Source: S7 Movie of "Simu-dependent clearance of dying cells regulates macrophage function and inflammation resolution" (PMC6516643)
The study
The authors use living Drosophila embryos, in which cell death and the clearance of dying cells can be manipulated genetically, to test how contact with apoptotic cells affects the behaviour of embryonic macrophages, including around laser wounds.

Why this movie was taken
It belongs to the experiment in which extra apoptosis is induced acutely. Two stage 15 embryos are shown side by side, in ventral view: left, control (srp-GAL4, UAS-GFP/CyO); right, hs-hid (srp-GAL4, UAS-GFP/CyO hs-hid), which carries the pro-apoptotic gene hid under a heat-shock promoter. Both were heat-shocked for 15 min at 39 °C, then the epithelium was laser-wounded 60 min after heat shock. Macrophages express cytoplasmic GFP (shown in grey), which is excluded from phagosomes, so these appear as dark round vacuoles. Apoptotic cells themselves are not labelled. Images are projections of z-stacks, taken about every 2 min for 1 h after a pre-wound image; labels run from 60 min to 2 h post heat shock. Dashed lines mark wound edges. Scale bar 20 µm.

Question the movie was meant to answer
How do macrophages behave around a laser wound with and without acutely induced apoptosis?

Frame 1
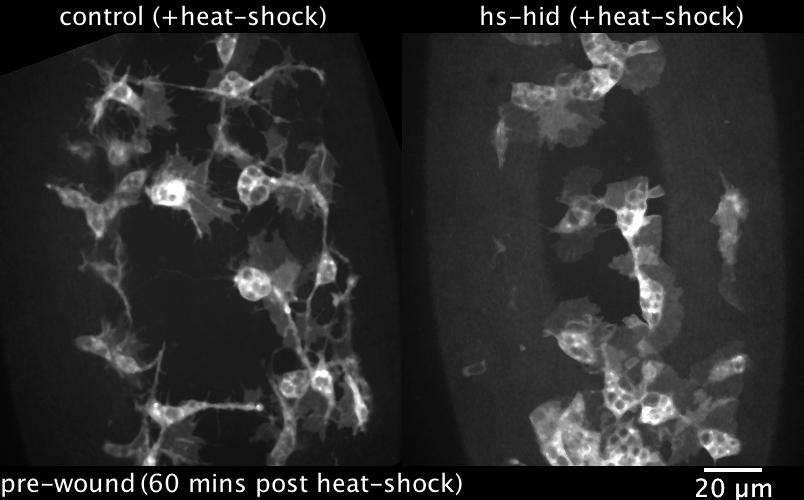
The macrophages (hemocytes) of these embryos patrol the thin, hemolymph-filled space between the ventral epidermis and the nerve cord. They crawl on actin-rich lamellipodia, and by stage 15 they normally disperse along the midline and the two lateral edges of the cord, helped by contact repulsion. They also engulf cells that die during development. From other work, a wounded epidermis produces a calcium wave and hydrogen peroxide, which draws macrophages in through Draper and Src42A signalling. Apoptotic cells also engage Draper, so a macrophage busy with corpses may respond differently to damage, and that is what the wound will test.

Before wounding, the control macrophages are spread out as a loose network, with fans of lamella and long, thin processes that often reach a neighbour. Several already hold GFP-excluding phagosomes, so they are not naive to apoptosis. In the hs-hid embryo, many macrophages are packed with vacuoles and gathered in clumps, leaving stretches of the ventral surface empty. This fits a heavier load of corpses after hid induction, although the dying cells are unlabelled. These cells still extend broad lamellae but have few long processes, so they can clearly still spread; probably engulfment or local corpses hold them together.

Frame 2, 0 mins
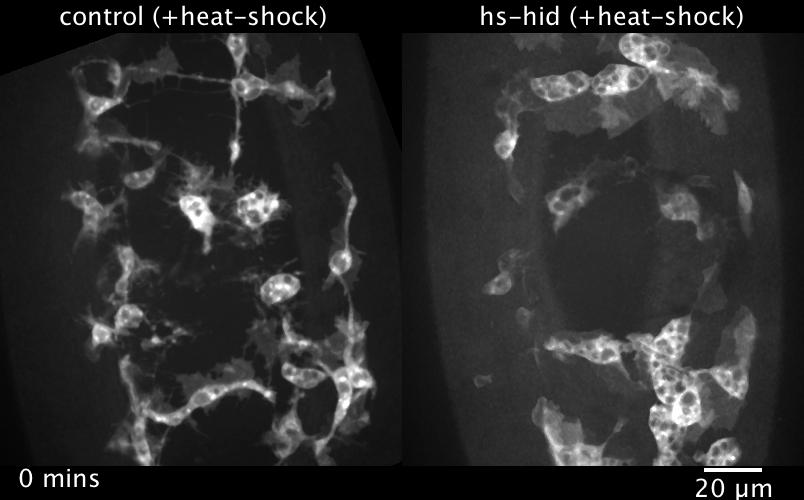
The first post-wound frame catches the macrophages (hemocytes) at the start of the response, before any have gathered. No wound edge is outlined yet, so I infer that the wound lies in the cell-poor central region of each embryo. In the control, several macrophages bordering it have lost most of their broad lamellae. One is now a smooth oval, others carry short spiky fringes, and small GFP-positive fragments lie nearby, perhaps torn processes or a damaged cell. The posterior cell does the opposite: its thin process now bears a ragged lamella 25–30 µm wide facing the centre, so protrusion toward the wound has probably begun. Cells farther away keep their long processes.

In hs-hid, the midline chain of vacuolated macrophages is gone, leaving a gap of about 45 µm with cells only at its rim. They may have been displaced or destroyed by the laser, or may have crawled away before it fired; one frame cannot tell. The remaining cells are still full of phagosomes, and several keep broad lamellae. No cell bodies have been recruited in either embryo, so this is close to a baseline: the control has more unburdened cells close by, while hs-hid has fewer near the gap and a corpse-laden cluster at one side.

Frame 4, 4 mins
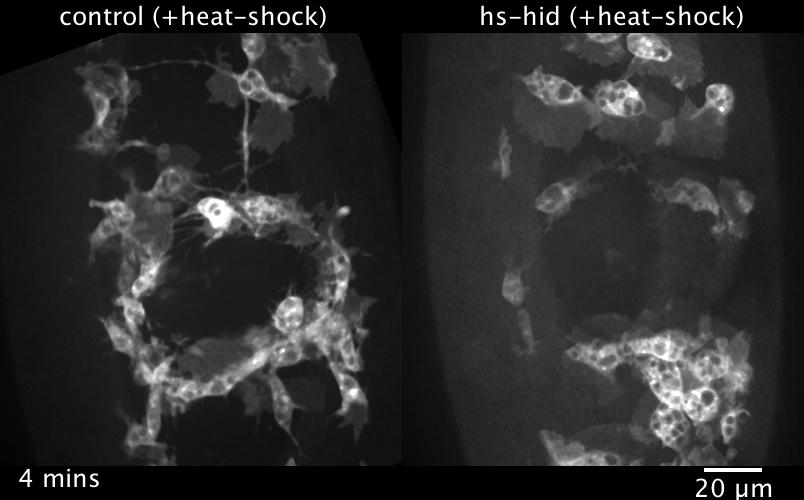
The control macrophages are now responding to the wound, polarising and linking into a nearly continuous ring around the damaged area. Those on the posterior side push a broad lamella inward within 2 min, while cells on both flanks elongate and draw together along the rim. Most bodies move only a few micrometres, so the ring comes mainly from nearby cells spreading, probably in response to early damage signals such as hydrogen peroxide. The rounded cell regrows short spikes but shifts outward to join the rim, by crawling or perhaps carried by retracting tissue. The GFP-positive fragments fade among neighbours; engulfment is possible but not resolved.

In hs-hid, the gap stays open. Its flanking cells barely advance, and the vacuolated posterior cluster packs tighter, with only modest lamellae facing the gap. Several control responders also carry phagosomes, so moderate loading does not block polarisation; heavier loading, competing corpses or fewer nearby cells could explain the weaker response.

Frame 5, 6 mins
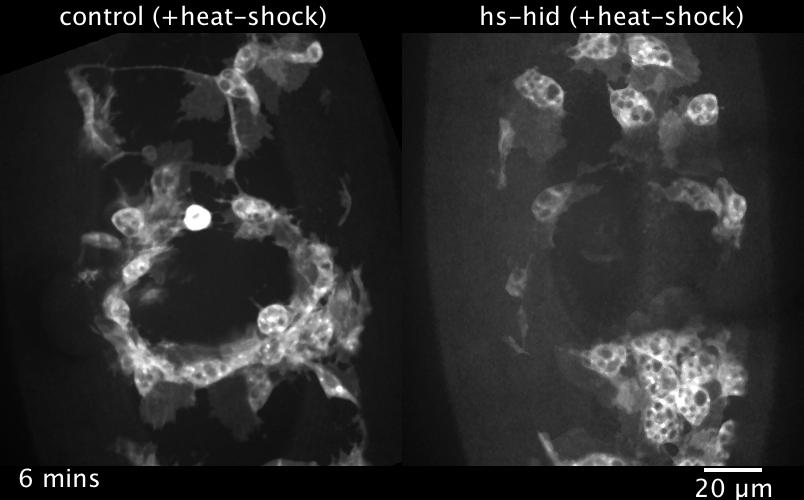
The control macrophages are moving from spreading to body translocation. The posterior cells' bodies advance about 4–5 µm toward the wound, while the front of their broad lamella barely moves, so the lamella narrows as the bodies fill it. This suggests that protrusion came first and the rear was then pulled in by actomyosin contraction. An elongated trailing cell also draws up into the rim, and the ring thickens. Some posterior cells still spread lamellae away from the wound, so not all are oriented to it.

The intensely GFP-positive macrophage at the anterior rim loses its processes and becomes a compact sphere, perhaps from injury or detachment. The other rounded cell loses most of its spikes, so its recovery is incomplete; its apparent shift matches a whole-field drift.

In hs-hid, the gap remains unfilled. The posterior corpse-laden cluster compacts without clearly advancing, and several anterior vacuolated cells round up with smaller lamellae, favouring weak polarisation over mere delay in arrival, though low local cell number still contributes.

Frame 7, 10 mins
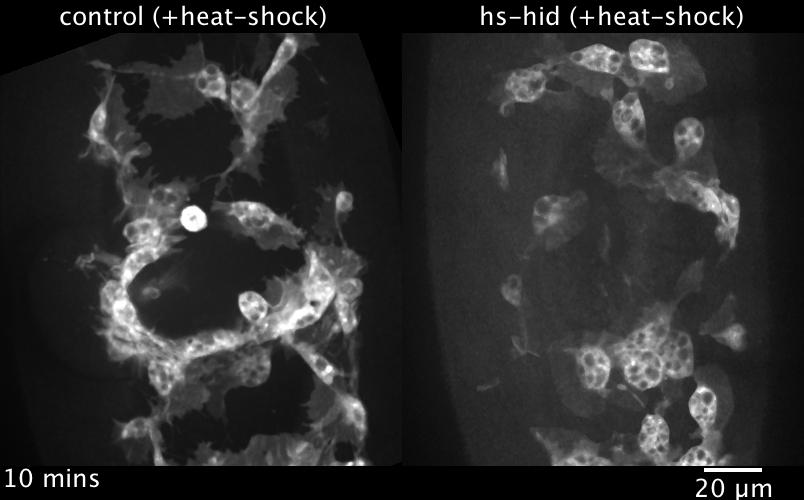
The control macrophages are tightening the ring while remaining at its rim. The posterior arc shifts several micrometres inward, and cells at its lateral corner push a new spiky lamella into the wound. Cells behind them draw up against the ring, suggesting that recruitment now reaches beyond the first row. The rounded cell also moves inward and becomes oval without a clear lamella of its own; neighbours or tissue closure may carry it. The anterior cell separates from the flank yet spreads a broad lamella, so the ring is a changing set of contacts, not a fixed cable. The intensely GFP-positive sphere stays rounded, without processes.

In hs-hid, the posterior cluster loosens into smaller groups and individual cells, still full of phagosomes. Some extend lamellae toward the gap, and a flanking cell spreads medially, but bodies barely enter it. The compaction was therefore brief, and the case against mere delay is weaker: heavily loaded macrophages can disperse and protrude, but advance little so far.

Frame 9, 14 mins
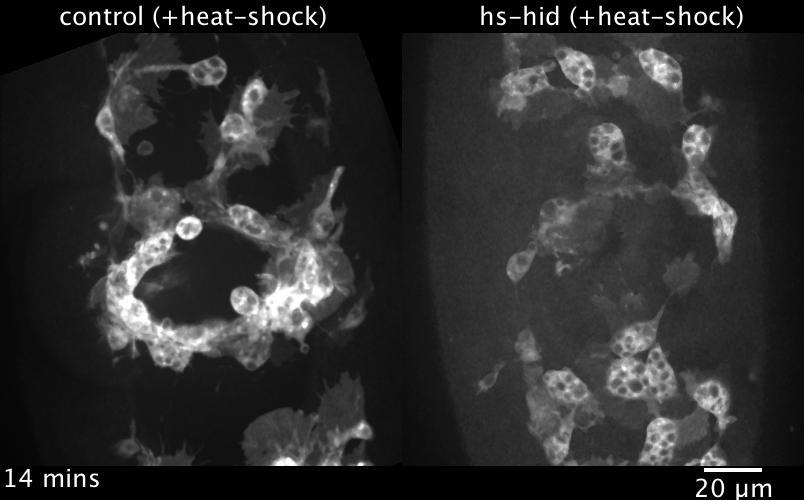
The control macrophages are consolidating the ring and cutting their ties to the cells behind it. Early in the interval the posterior arc withdraws its outward-facing lamella and the elongated trailing cell rounds up into the rim, leaving a nearly bare band between ring and posterior neighbours. This fits a shift of protrusion and adhesion toward the wound. The anterior cell reconnects with the flank, while cells crowding the lateral corner advance a lamella, narrowing the open centre. The remaining posterior cells keep broad fans, one facing the wound, but have not crossed the bare band. The oval cell stays rounded, and vacuoles now show in the intense sphere as its GFP signal falls.

In hs-hid, a flank cell spreads a broad lamella along the gap's anterior side, and branched GFP-positive strands, perhaps torn or retracting processes, appear beside it from 12 min. An anterior vacuole-packed macrophage crawls roughly 12 µm, partly toward the gap, so phagosome load does not abolish motility. A posterior cell stretches a lamella into the gap on a thinning tether, yet its body lags, while a neighbour moves away. The gap is thus being covered by lamellae rather than by recruited bodies, and with little coordination.

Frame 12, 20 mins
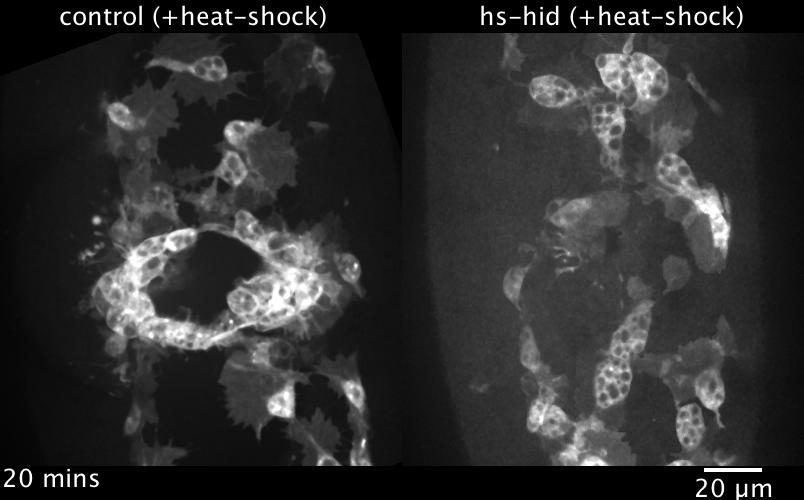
The control macrophages receive a second wave of recruits, as distant cells now cross the bare band behind the ring. One posterior cell sends its broad fan forward to reach the rim, and its compact, phagosome-bearing body follows about 20 µm in 6 min; a neighbour advances similarly, so the wound cue probably still acts beyond the first row. The ring itself smooths posteriorly as its remaining outward bulges draw in, while the lateral crowd still intrudes on the centre. The intense anterior sphere elongates and joins its neighbours along the rim, so its rounding was transient and it has recovered.

In hs-hid, the tether to the advanced lamella thins out of sight by 16 min and the flat patch stays behind. Its short tail still points at the presumed parent, so it may be a torn fragment, a separate cell or a lamella held on a thread too fine to resolve. That parent stretches toward the gap behind a fresh lamella, a flank cell broadens its own, and an anterior lateral cell crawls about 12 µm toward the gap's margin, but others cluster anteriorly. Heavily loaded macrophages thus move and protrude, but still form no ring.

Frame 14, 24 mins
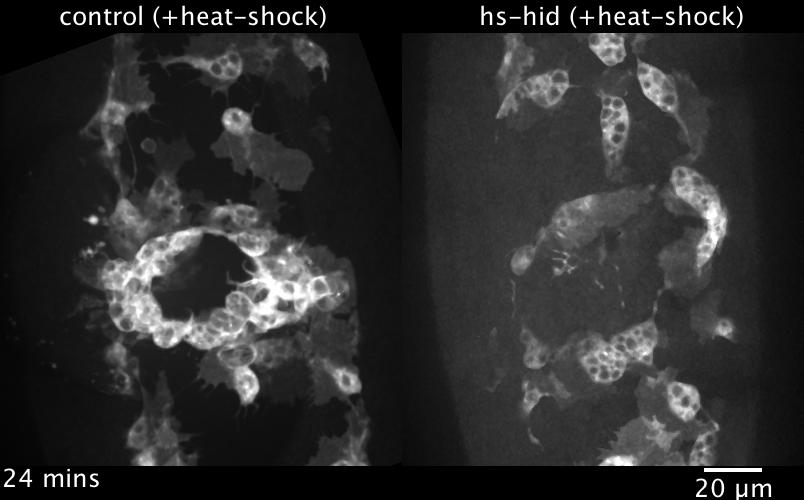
The control macrophages are still recruiting, but the ring now gains cells without closing its centre. An anterior cell parts from its broad-fanned partner and crawls about 16 µm in 4 min to dock on the rim, body leading and with little lamella. A posterior follower gathers in its fan and tail as its body approaches, and the cell ahead of it shows a large GFP-excluding vacuole, probably a big phagosome. The oval cell settles among the posterior arc, where bodies now bulge as separate, rounded units. Cells at the lateral corner send thin, curved processes into the wound, probably probing it.

In hs-hid, the anterior cluster disperses and two of its cells elongate toward the gap. A lightly vacuolated cell stretches along the anterior margin, and a flanking cell crawls up to touch it. The posterior pair turns sideways, but one of them keeps a thin process, about 10 µm long, that reaches a flank cell's lamella where the isolated patch had been. The patch may therefore never have been cut off, and cells on two sides of the gap briefly touch. The gap is loosely outlined, so these cells respond partly, without a compact ring.

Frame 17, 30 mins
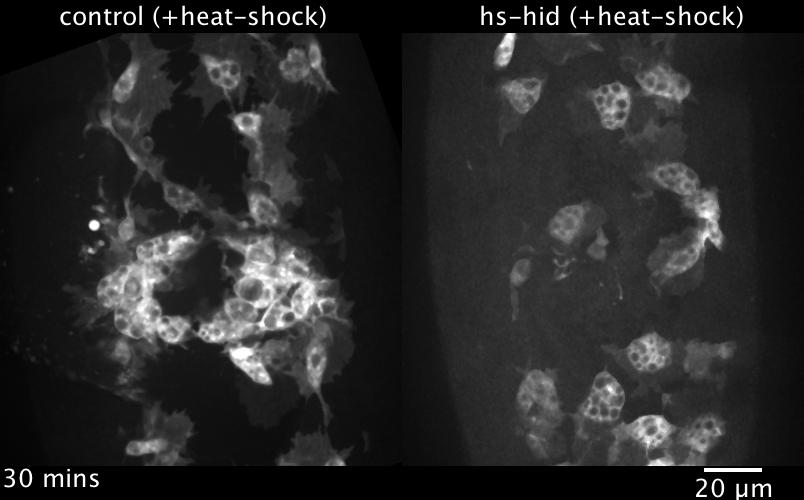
The control macrophages are loosening the ring while staying at the wound. The anterior arc thins and parts, then the posterior arc splits, leaving two crowded lateral groups around a narrower opening. Cells in the larger group become separable and show large round compartments, perhaps debris phagosomes, though overlapping bodies could look similar in projection. Recruitment continues: a posterior lateral cell polarises behind a broad lamella and crawls about 12 µm wound-ward with a thin tail. An anterior rim cell shifts outward, so contact with the wound is not permanent. The posterior cell's large vacuole shrinks and vanishes within 4 min, too fast for ordinary digestion, so my phagosome reading is doubtful; it may have been a fluid-filled vacuole or an enclosed space.

In hs-hid, the loose outline dissolves. The anterior-margin cell pulls in its long lamella and rounds up, as does another anterior cell, and the posterior pair separates, one moving about 13 µm away. Only the flank pair holds, with a lamella facing the gap. These cells start responses but do not sustain them, perhaps because nearby corpses compete with the wound cue.

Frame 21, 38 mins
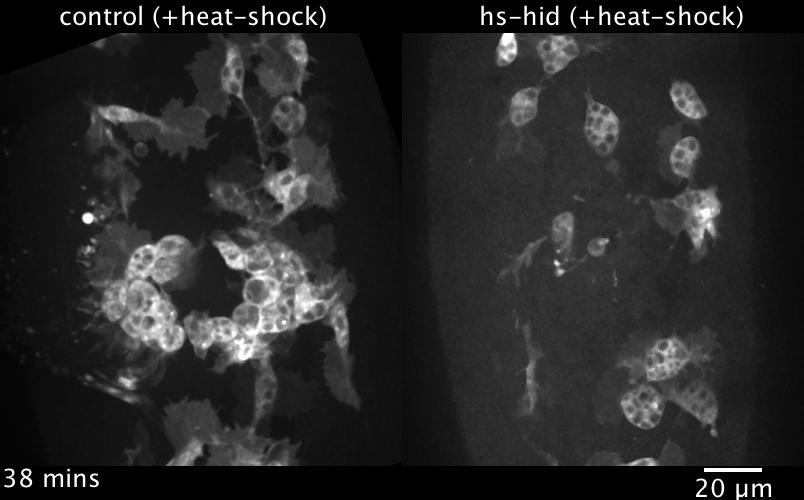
The control macrophages stay at the wound and appear to shift from spreading over it to clearing it. In both lateral groups, bodies become rounder and more distinct, and a compartment about 8 µm across holds its shape and place for 8 min, which supports a debris phagosome better than my doubts about the transient vacuole allowed. The posterior split widens, then nearly closes as rim cells push across, while the anterior gap persists. The intensely GFP-positive posterior cell docks, others stretch toward the rim, and an anterior cell crawls about 20 µm to join its neighbour, so recruitment continues. Another slides along the margin without approaching, and the lateral group opposite spreads a lamella outward, so orientation is loosening.

In hs-hid, the few cells at the wound are failing to hold it. The anterior-margin cell shrinks by about 40% as its vacuoles become indistinct, while a small GFP-positive body beside it compacts and brightens; a dying macrophage or cell remnants would look like this, as would cells sinking out of the imaged depth. The flank pair clumps, keeping only a small medial lamella, and an adjoining vacuolated cell leaves anteriorly. Posterior cells regroup among themselves, and a lateral one thins and fades. Motility persists, but wound-directed protrusion is now minimal.

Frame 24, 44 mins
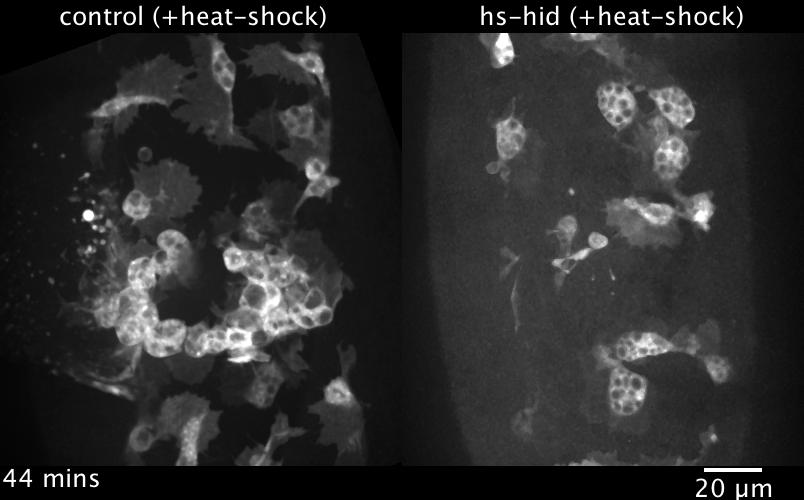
The control macrophages are reorganising their two lateral groups back into one arc. Rim cells bridge the posterior split by 42 min and the group opposite the crowded side strings out into a chain, while the anterior side stays open, so cells redistribute along the margin without filling the centre. The 8 µm compartment persists and further large ones stand out on the outer side of the crowded group, consistent with debris uptake. Orientation is mixed: an anterior flank cell spreads a broad fan beside the opening, but the elongated posterior-lateral cell leaves the rim and rounds up about 20 µm behind it, and an anterior pair loses its lamella and shifts outward.

In hs-hid, the flank clump separates and one cell regrows a broad lamella medially, so its earlier withdrawal was not final. Near it, the branched strands and the small body condense into a bright rod and a 7 µm bead that stay in place, more like cell remnants or a rounded cell than a crawling macrophage. One anterior vacuolated cell crawls about 11 µm posteriorly, but another turns away to join two corpse-laden neighbours. Protrusion and motility thus persist, probably with weak or competing guidance rather than a failed migratory machinery.

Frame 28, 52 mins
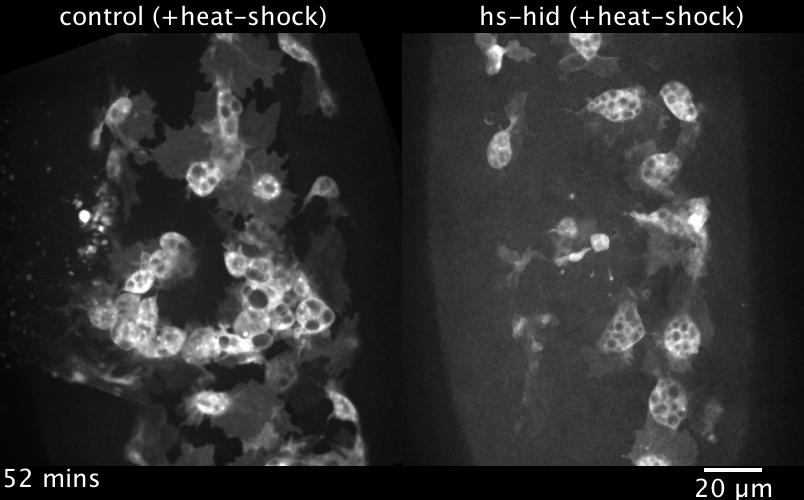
The control macrophages now hold their place at the wound while cells around it resume patrol-like movement. Both lateral groups and the posterior arc keep their positions around an open centre. The 8 µm compartment persists, becoming darker and more sharply outlined, and a corner cell with several large vacuoles stands apart, strengthening the debris-phagosome reading. The anterior flank cell crawls about 25 µm across the open anterior side and slightly away, passing the opening without entering. One of the anterior pair respreads a broad lamella medially, so its earlier retraction was temporary. Any wound cue is probably now weak or overridden there. Posteriorly, thin processes briefly link the corner cell to a neighbour, then disappear.

In hs-hid, the flank cell's medial lamella narrows and retracts, while spreading reappears posteriorly. The shrunken anterior-margin cell puts out a thin lamella again, so it is probably still alive, while the rod and bead beside it stay put. The posterior group separates: one cell shifts about 9 µm toward the gap, a lateral one moves in medially about 15 µm, and a third moves away. These vacuole-packed cells still move, but without a shared direction or a ring.

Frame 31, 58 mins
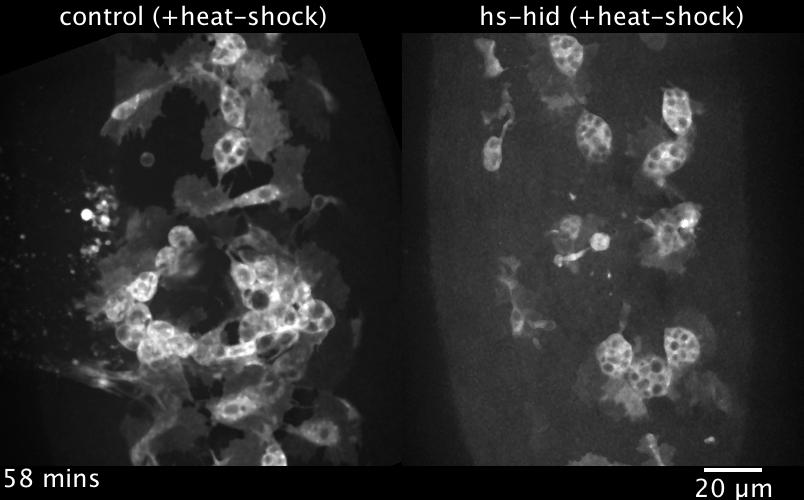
The control macrophages still hold the wound an hour on, as a persistent U-shaped group with an open centre and anterior side. The 8 µm compartment stays dark and round, as expected of a slowly processed phagosome. At the posterior arc, however, a dark notch open to the centre at 56 min is bridged by a thin process at 58 min, so some apparent vacuoles are just spaces between cells. Around the group, movement is mixed: one anterior vacuolated cell backs away about 13 µm, while another elongates across the anterior side behind a broad lamella, and lateral cells spread outward.

In hs-hid, one posterior cell draws back from the gap, trailing a thin tail, and another moves up about 11 µm; with a third they form a cluster whose lamellae face mainly away. An anterior cell crawls about 13 µm toward the gap. These cells are not immobile, so weak direction and persistence look more important than a failure to crawl, probably because corpses compete with the wound cue. Slower migration is not excluded: in another model of excess apoptosis, macrophages move more slowly and reach wounds in lower numbers [PMC7428013]. Fewer nearby cells may also contribute.

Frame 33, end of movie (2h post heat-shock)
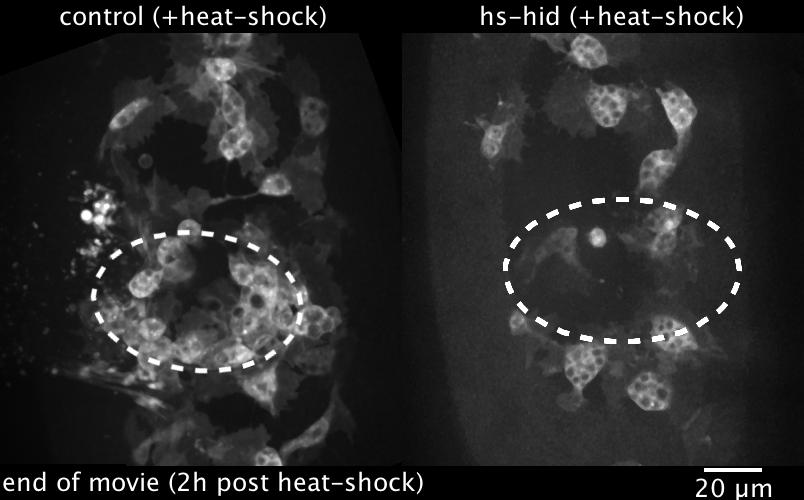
The outlined wound edges show the outcome of the hour: control macrophages have accumulated in and along the wound (about 72 by 48 µm), while a similar or slightly larger wound in hs-hid (about 82 by 50 µm) holds few. The outline places much of the control ring, and the hs-hid flank cells, inside the wound. Cells jump unusually far from the last timed frame and faint ones appear, so this is probably a separate, perhaps later or deeper stack.

The control cells stay crowded there, and the large GFP-excluding compartment persists, as debris uptake would predict. In the posterior part of the centre, which had looked open, weakly fluorescent, vacuole-bearing cell material now shows, so the centre is not wholly empty. Nearby, the cell stretched across the anterior side has pulled in its lamella, leaving a thin tail, so not every approach leads to recruitment.

In hs-hid, the corpse-laden posterior cluster separates and one cell reaches the margin, while an anterior cell shifts about 12 µm away and spreads. Inside the wound, a weakly fluorescent cell appears spread out beside the small round body.

Both embryos were heat-shocked, so heat alone does not explain the contrast. Competition from apoptotic cells remains likely, but fewer starting cells could contribute, and this is one embryo each.

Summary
Embryonic macrophages patrol beneath the epidermis, engulf dying cells and crawl toward damage. Before wounding, control cells form a spread network, some carrying phagosomes; hs-hid cells are heavily vacuolated and clumped, fitting a greater corpse load. By 4–6 min, neighbouring control cells polarise, spread lamellae and link around the wound, then pull their bodies in. From 14 to 24 min they consolidate a ring while more distant cells join, one travelling about 20 µm in 6 min. From 30 min the ring opens into lateral groups, then a U shape by 44 min; large compartments suggest debris uptake, and most cells stay to the end. The hs-hid macrophages still crawl and protrude. Their posterior cluster disperses from 10 min and a loose outline forms at 18–24 min, made largely of lamellae, but it dissolves by 30 min. One cell left at the wound then shrinks, beside GFP-positive remnants. Later movements are poorly directed, and few cells occupy the wound at the end.

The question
Control macrophages accumulate at the wound within minutes, recruit more cells and remain for an hour: GFP covers roughly 20% of the finally outlined area at 0 min, 60% by 14 min and 70% from 28 min. After hid induction, cover is about 10% at 0 min, reaches only about a third at 18–22 min, mostly as thin lamellae, and then fluctuates between about 15% and 30%. The movie answers this descriptive question clearly for these two embryos: compare 6, 24 and 44 min, and the final frame with its outlined wounds. The cause is only partly addressed. Heat shock is shared, and motility persists, so competing corpses or heavy phagosome load are plausible. However, apoptotic cells are unlabelled, the hs-hid embryo has fewer cells near the wound from 0 min, and there is one embryo per condition.

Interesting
1. Vacuole-packed hs-hid macrophages crawl 10–15 µm yet reverse or regroup. Guidance or persistence may fail before motility does. In repo mutants, excess apoptosis slows macrophages, but speed does not track their vacuole number [PMC7428013], so contact with corpses may matter more than load. Fairly confident for this embryo; tracking speed and directionality in many embryos, with labelled corpses and matched starting numbers, would test it.

2. Control macrophages keep a mostly open centre for an hour, although much of their group lies inside the final wound outline; another control embryo of this study keeps a similar ring. They may follow an adhesive or debris-rich zone, or the centre may lack a substrate. Faint cell material in the centre of the final frame suggests that depth also plays a part. The pattern is clear, the cause a guess; imaging epithelium, matrix and debris together, in different wound sizes, would help.

3. The crowded posterior hs-hid cluster of roughly eight macrophages at 6 min is down to about three clear cells by 44 min, and at the wound one cell shrinks beside a compact, immobile GFP-positive bead. Macrophages may leave the imaged volume, or some may die, since the heat-shock promoter need not spare them. Low confidence, as the shrunken cell later respreads; deeper stacks, a nuclear marker and a caspase reporter would distinguish these, and p35 expressed only in macrophages would test a direct effect of hid.

